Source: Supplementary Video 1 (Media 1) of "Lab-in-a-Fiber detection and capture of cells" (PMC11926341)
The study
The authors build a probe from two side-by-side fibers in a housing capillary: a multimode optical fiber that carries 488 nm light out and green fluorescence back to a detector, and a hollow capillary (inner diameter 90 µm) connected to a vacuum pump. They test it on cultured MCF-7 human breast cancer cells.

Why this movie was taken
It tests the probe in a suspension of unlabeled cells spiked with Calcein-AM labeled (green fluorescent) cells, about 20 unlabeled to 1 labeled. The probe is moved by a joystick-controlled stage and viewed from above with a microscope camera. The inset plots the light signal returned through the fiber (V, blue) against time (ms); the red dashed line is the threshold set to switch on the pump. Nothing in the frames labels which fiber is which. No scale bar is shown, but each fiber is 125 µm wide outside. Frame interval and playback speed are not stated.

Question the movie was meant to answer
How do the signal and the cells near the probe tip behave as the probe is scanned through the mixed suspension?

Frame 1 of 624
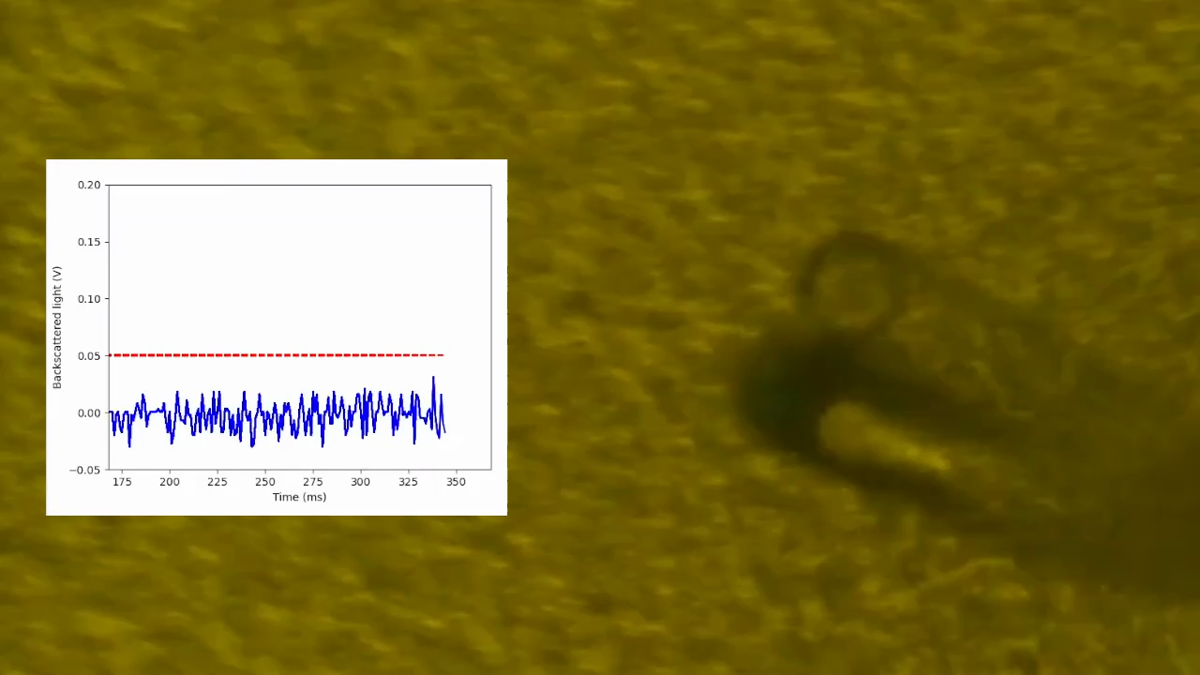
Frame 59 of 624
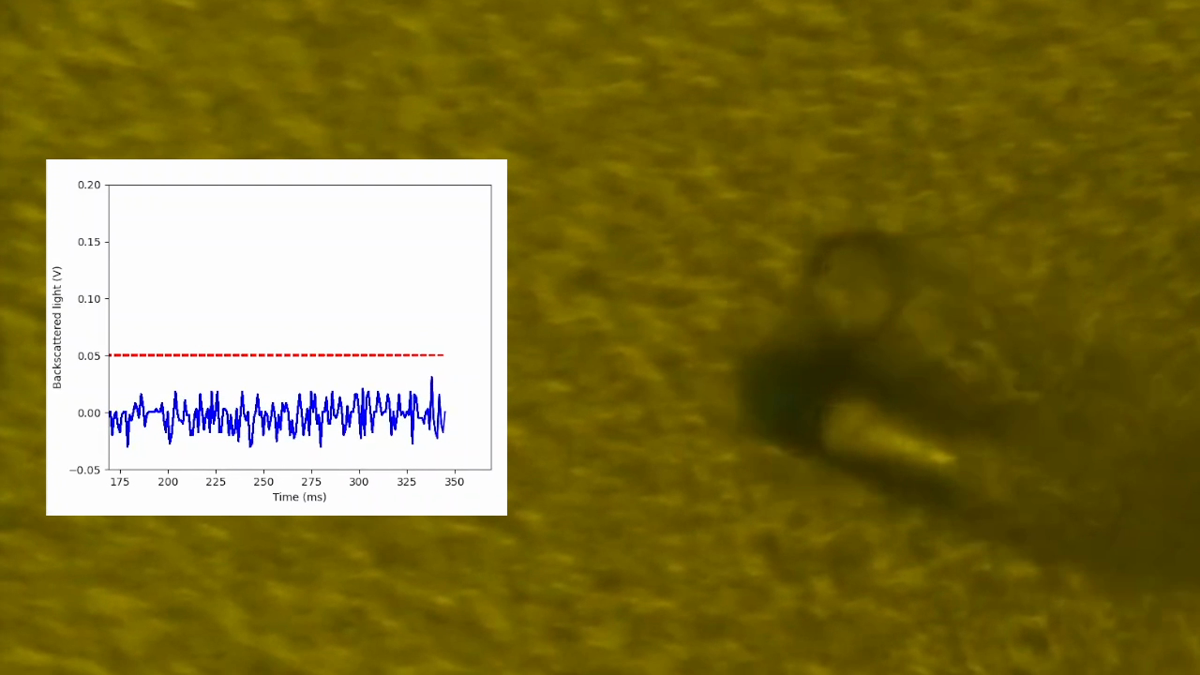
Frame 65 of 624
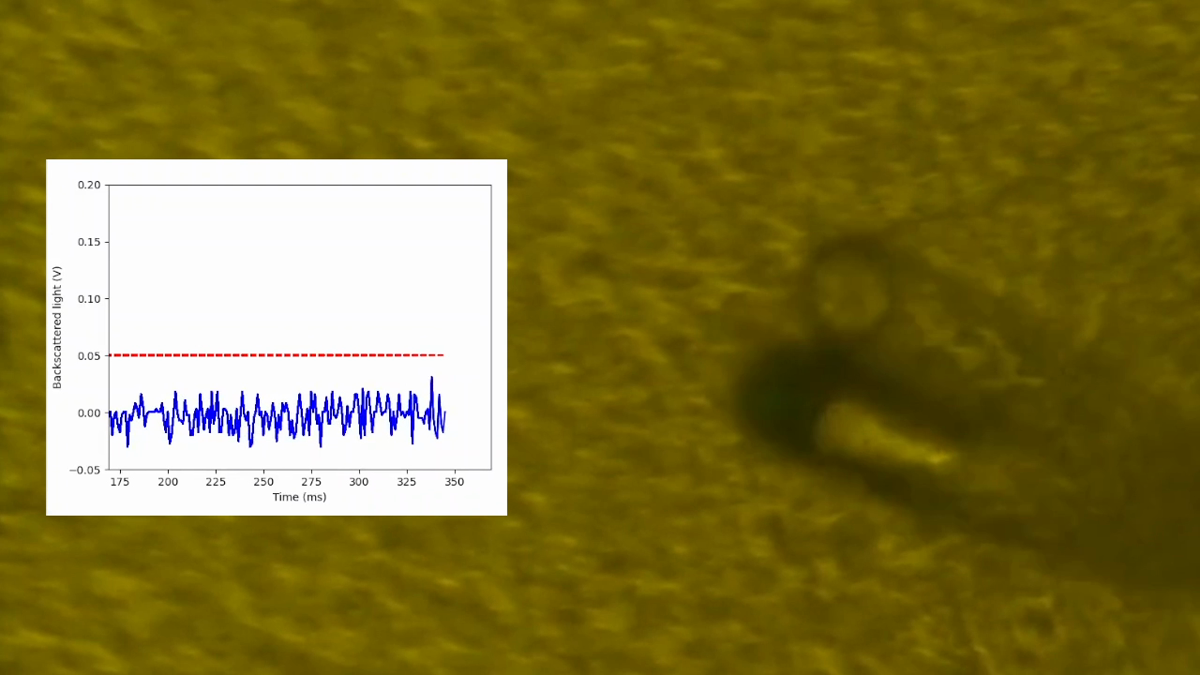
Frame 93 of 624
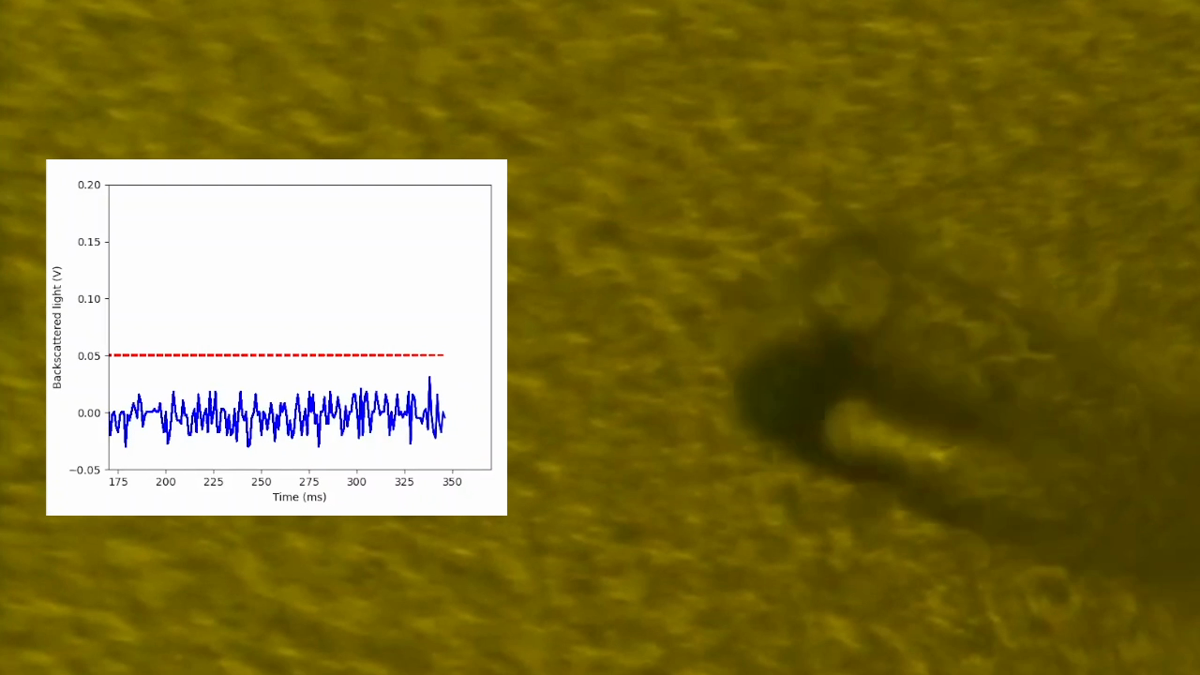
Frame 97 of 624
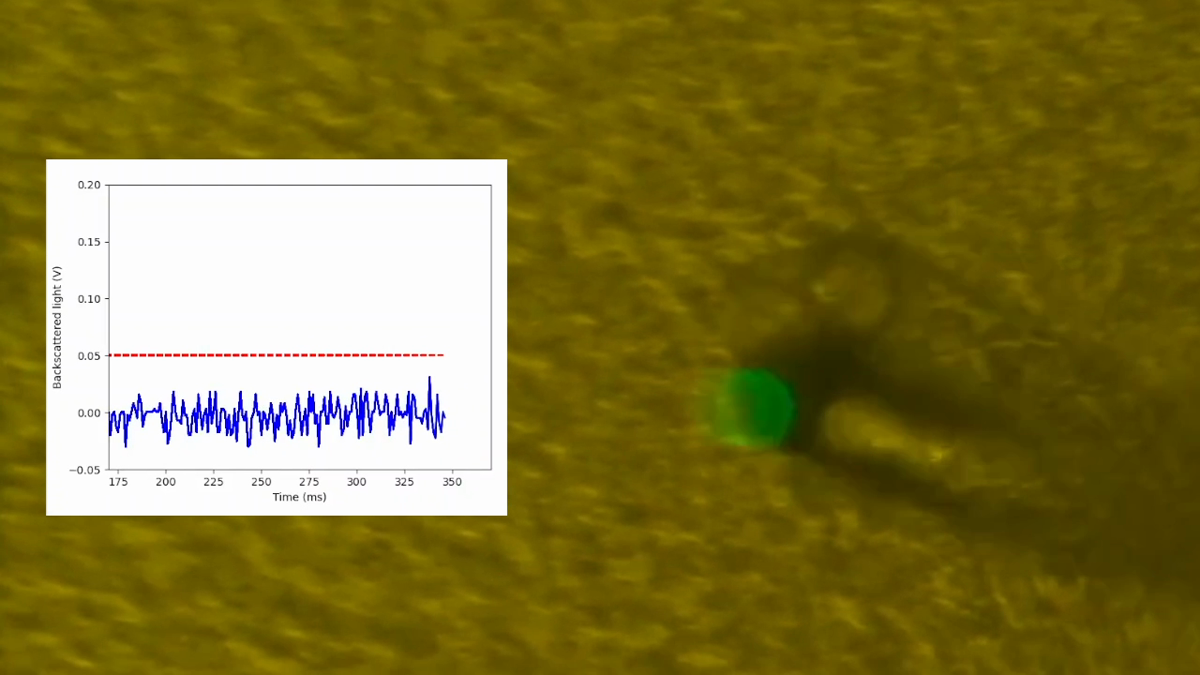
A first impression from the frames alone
The plot's time axis may really be seconds, with about one reading per unit, so the scan was barely sampled. Seen: the trace advances about 11 axis units over 624 frames, roughly 57 frames per unit. The high reading drawn at frame 369 stays the last point through frame 427, and the next has appeared by frame 445, a gap of about that length. Inference: if the movie ran near 60 frames per second, one unit would be close to one second and the 'ms' label would be wrong. The sweep of about 120 µm in frames 55-107 would then receive about one reading, although several MCF-7 cell diameters passed the tip. Suction would also begin and finish between two plotted readings, so the fall to baseline cannot time a cell's departure. The frame rate is not stated, so the unit is a guess; the sparse plotting is visible.

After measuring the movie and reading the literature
Plot's time axis counts readings, not milliseconds
In this one movie the signal plot moved on by one unit at each of 11 updates, including the single update that came about a third late, so its "ms" axis most likely counts readings, with only one reading shown for about every 55 movie frames.

The probe is meant to sense a labelled cell and suck it in, so the time axis says how often it looked and how fast it acted. First, the limits: there is one movie, one suction event and one late update; frame rate, logs and pump setting are unavailable, so no absolute time is measured.

The sparse plotting is seen. The inset changes 11 times. Nine of ten intervals are 52-58 frames; one, right after the threshold crossing, is 74. Each update adds one point, and 11 of 11 move the trace by 0.96-0.98 unit, 11.04 in total. The late update moved 0.964; elapsed time would have needed about 1.35. When I added that excess artificially, the same measurement returned 1.352, and the microscope view kept moving meanwhile. So the axis most likely counts readings. This corrects the first reader: "ms" looks wrong, but the unit is a reading, not strictly a second. A fit meant to show one point per unit in the older trace was inconclusive.

Literal milliseconds also fit poorly with the rest, by inference. The green spot flashes 23 times within 4.9 units; at the stated 100 Hz pulsing that needs at least 45 ms per unit. Suction clears cells to about 200 µm from the capillary centre in 8 frames, 0.15 unit, while the paper's fill rates imply tens of milliseconds.

The cause is untested. At 60 frames per second a reading takes 0.91 s and the late update adds 0.32 s, near the tested 300 ms pump setting, which would suit a loop blocked while the valve is open. At 30 frames per second the match is lost. A faster hidden trigger, or a replayed inset held at the spike, remains possible.

Consequences for this run: a 147 µm sweep contains one plotted update, and visible clearing lies wholly between the spike and the next point, so the plotted fall cannot time a cell's departure. Five points were plotted while the tip flashed green and only the fifth crossed threshold; whether the earlier four missed a cell cannot be told.

The paper keeps the axis in Fig. 4 and states detection at 350 ms, with no loop rate in the text. A supplement caption, "datapoints, each corresponding to 1 ms", suggests how the label arose; Table S1 could not be displayed. The nearest opened paper on the general point, PMC11021878, reports measured loop latency. What is new is small: this trace's "ms" are probably reading numbers. The capture itself is not contradicted.

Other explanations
1. Live elapsed milliseconds: against it, the late update's 0.964 step with a positive control, and 23 flashes in 4.9 units. About 2%.
2. Elapsed seconds: right size only near 60 fps; against it, the same late update, unless the stamp is rounded or simply incremented, which is then a counter. About 5%.
3. Slow replay of a genuine 1 kHz log composited beside the view, held by an editor at the spike: it would give one unit per step and one long hold. The live camera picture during the hold argues against freezing the whole movie but not the inset alone. About 5%.
4. Origin of the label: each point is one 1 ms acquisition and dead time is ignored. Supported only by the Fig. S1 caption, "10 datapoints, each corresponding to 1 ms", a different experiment. This is a form of the counter, about 55%.
5. A faster hidden trigger with the plot as a slow display: not excluded. The single late update follows the spike, which favours one shared loop, but n = 1. About 30%; compatible with the counter.

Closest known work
PMC11926341 (source, opened): same trace, labelled ms; no mention of counter, dead time or loop rate.
PMC11021878 (BRAND closed-loop platform, opened at passages), nearest for the general point: software control loops have latency that must be measured, and it reports under 8 ms. Same problem, different field, no mislabelled axis.
PMC5514097 (fibre micro-flow cytometer, opened at passages): PMT signals recorded by USB oscilloscopes; no such issue in those passages.
PMC8309661 (timing and jitter, abstract only).
Ref. 27, cited for pump control, was not found in open PMC.
Left as new: only that this particular published trace and its 350 ms are probably reading numbers.

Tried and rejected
Camera rate from repeated frames: no period found. No source video, so no metadata. First registration searched too narrow a range and gave a false 0.13-0.16 unit step; redone with wider range and a positive control. Knot-spacing fit of older readings: inconclusive. Bleaching as a clock not used: the green disc is far larger than an MCF-7 cell and changes size and brightness in steps. Matching readings to green-on frames: inconclusive, as green was on and off around most updates.

